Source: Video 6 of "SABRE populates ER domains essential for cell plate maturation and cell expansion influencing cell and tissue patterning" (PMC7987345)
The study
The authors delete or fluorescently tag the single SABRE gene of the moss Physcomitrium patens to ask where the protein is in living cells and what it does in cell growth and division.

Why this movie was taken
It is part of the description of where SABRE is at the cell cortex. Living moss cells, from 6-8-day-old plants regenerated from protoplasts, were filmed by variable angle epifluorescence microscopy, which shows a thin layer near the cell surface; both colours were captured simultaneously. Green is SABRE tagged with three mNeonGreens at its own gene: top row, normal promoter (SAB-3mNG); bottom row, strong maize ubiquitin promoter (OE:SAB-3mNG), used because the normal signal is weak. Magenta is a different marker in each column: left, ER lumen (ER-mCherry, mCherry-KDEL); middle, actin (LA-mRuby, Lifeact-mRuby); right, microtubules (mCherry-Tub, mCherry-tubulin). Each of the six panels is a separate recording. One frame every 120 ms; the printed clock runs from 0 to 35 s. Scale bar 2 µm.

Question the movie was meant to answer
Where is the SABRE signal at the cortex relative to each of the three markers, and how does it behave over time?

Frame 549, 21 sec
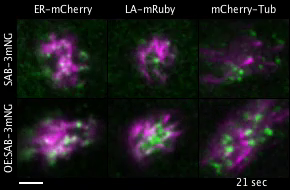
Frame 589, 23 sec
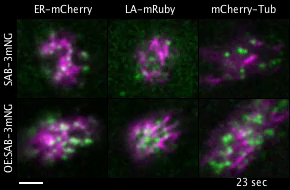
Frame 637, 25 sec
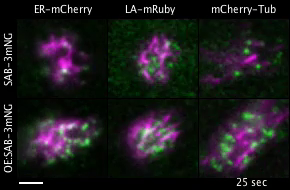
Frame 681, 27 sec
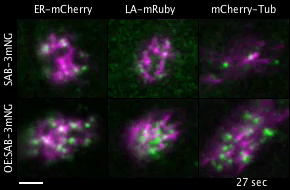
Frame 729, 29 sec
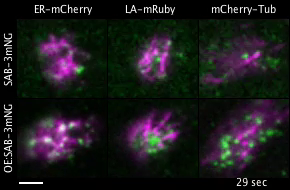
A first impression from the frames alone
One ER tip loses and regains a SABRE punctum several times. Seen: a compact punctum stands at or just beyond this tip near 21 s, spreads into a streak, re-forms near 23 s, dims near 24 s, is bright at 26-30 s, dips, and recovers from 31 s to the end. The hook-shaped ER persists throughout, and no dot is seen travelling to the tip. Known: ER-plasma membrane contacts can be fixed places on a moving ER, and SABRE relatives are thought to be bridge-like lipid carriers at contacts. Inference: SABRE may load and unload at a fixed contact rather than ride the ER. That would make site memory, not punctum lifetime, the main feature of its cortical behaviour. Dipping in and out of the thin imaged layer, or fluorophore flicker with few molecules per dot, could look the same.

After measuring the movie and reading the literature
SABRE dot dims but stays at ER end
At one ER end in one moss cell, SABRE signal dims and brightens but is present in all 124 images over the last 14 s, and a second dot approaches along the ER, so the movie does not show a fixed site that empties and refills; why the brightness changes is untested.

What could not be tested comes first: there is no contact-site marker, bleaching or raw intensity here, so the cause of the brightness changes is open. Two ideas I held, that the dot rides the ER end and that SABRE prefers ER ends, did not survive testing.

The record is one ER end in one cell with SABRE at its normal level. From about 20.5 s a compact SABRE spot sits at or just beyond the tip of the lower ER limb. The first reader saw it lost and regained, with nothing travelling to it, and proposed a fixed contact with site memory.

It dims but is not lost. Signal passes threshold in 124 of 124 images. Among equal-sized boxes on the ER, only this region does so; empty boxes almost never pass, and the same measure reports true loss at two other sites. A few empty-box values exceed the weakest tip value, so the faintest single images are less sure.

The 24.5 s dip is a display effect: background halves as another dot brightens, and the dip disappears after division by background. Dimmings near 23 s and 29.9 s persist as three- to fourfold partial changes. Exchange, focus and few-molecule noise all remain possible.

One dot does approach. It appears on the almost empty limb near 25.8 s, moves outward and abuts the tip dot by 27.8 s; one bright spot is left at 30.2 s. Its earlier path is not continuous and total signal is not conserved, so fusion is not shown.

The spot shifts locally by 0.3-0.4 µm while the whole ER hardly drifts, which counts against a strictly fixed place. Its overall correlation with the ER edge rests on one shared step; within epochs it is weak or absent. ER ends are not generally favoured: roughly equal to interior in this cell and lower in the overexpressing cell.

Two dip-and-return episodes are ordinary beside 0-4 at random ER positions. What stands out is continuous occupancy, not recurrence.

The paper already reports SABRE dots moving on ER tubules, including in what looks like this cell, and shows the puncta depend on SABRE. It does not discuss this end. Persistent puncta at plant ER-PM contacts are known for SYT1. What is left is one persistently occupied end, a small addition. Site memory is not supported.

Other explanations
1) Fixed contact exchanging SABRE: about 15%. For: uniquely persistent occupancy; partial dips survive correction. Against: 0 of 124 images empty; local shift of 0.3-0.4 µm; one dot seen arriving; 2 episodes is ordinary (random ER positions: median 1, 5th-95th percentile 0-4). Exchange within an occupied site is not excluded.
2) Focus or thin-layer movement as main cause: about 12%. For: total signal over tip plus limb falls and returns together around 29.9 s. Against: tip green and red correlate only 0.17-0.19, a weak test because the channels are scaled separately.
3) Display gain alone: about 3%. Explains 24.5 s, not 23 s or 29.9 s.
4) Blinking or few-molecule noise as main cause: about 5%; needs raw counts.
Colour bleed as a source of the tip's red signal: little support (red vs green fluctuation -0.02).

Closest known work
Nearest: PMC7987345 (source, opened at passages and figures): same cell, SABRE dots on and moving along ER tubules. Left as new: only that one ER end stays occupied for 14 s with partial dimming.
PMC5100027 (opened at passages): Arabidopsis SYT1 puncta are stable on stationary ER at ER-PM contacts; VAP27 fluorescence recovers at the same spot after bleaching. Same idea of persistent sites; different proteins, with PM marker and FRAP that are missing here.
PMC12406788 (opened at passages): human BLTP2, a relative, throughout the ER and enriched at ER-PM contacts; no tip dwell or recurrence in passages read.
PMC7238208 and PMC4033215 (opened at passages): ER anchors and persistent ER puncta in plants; no SABRE.
PMC12270902 (abstract only): BLTP2 at ER-PM contacts.
Searches returned no paper on recurrence of SABRE-family sites.

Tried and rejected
Riding the ER end: overall correlation does not hold within epochs; withdrawn as a shown result. Preference for ER ends: 2 of 4 windows clearly above interior by 0.09-0.10 here, 1 equal, 1 below; 0 of 4 above in OE; dropped. Single-spot tracking: switched dots at 28 s, replaced by a two-spot fit, which itself may swap spots at 21-22 s. Fusion with conserved signal: fails. Recurrence: 2 episodes, ordinary. Focus by red/green correlation: not decisive. Other movies: no comparable data.

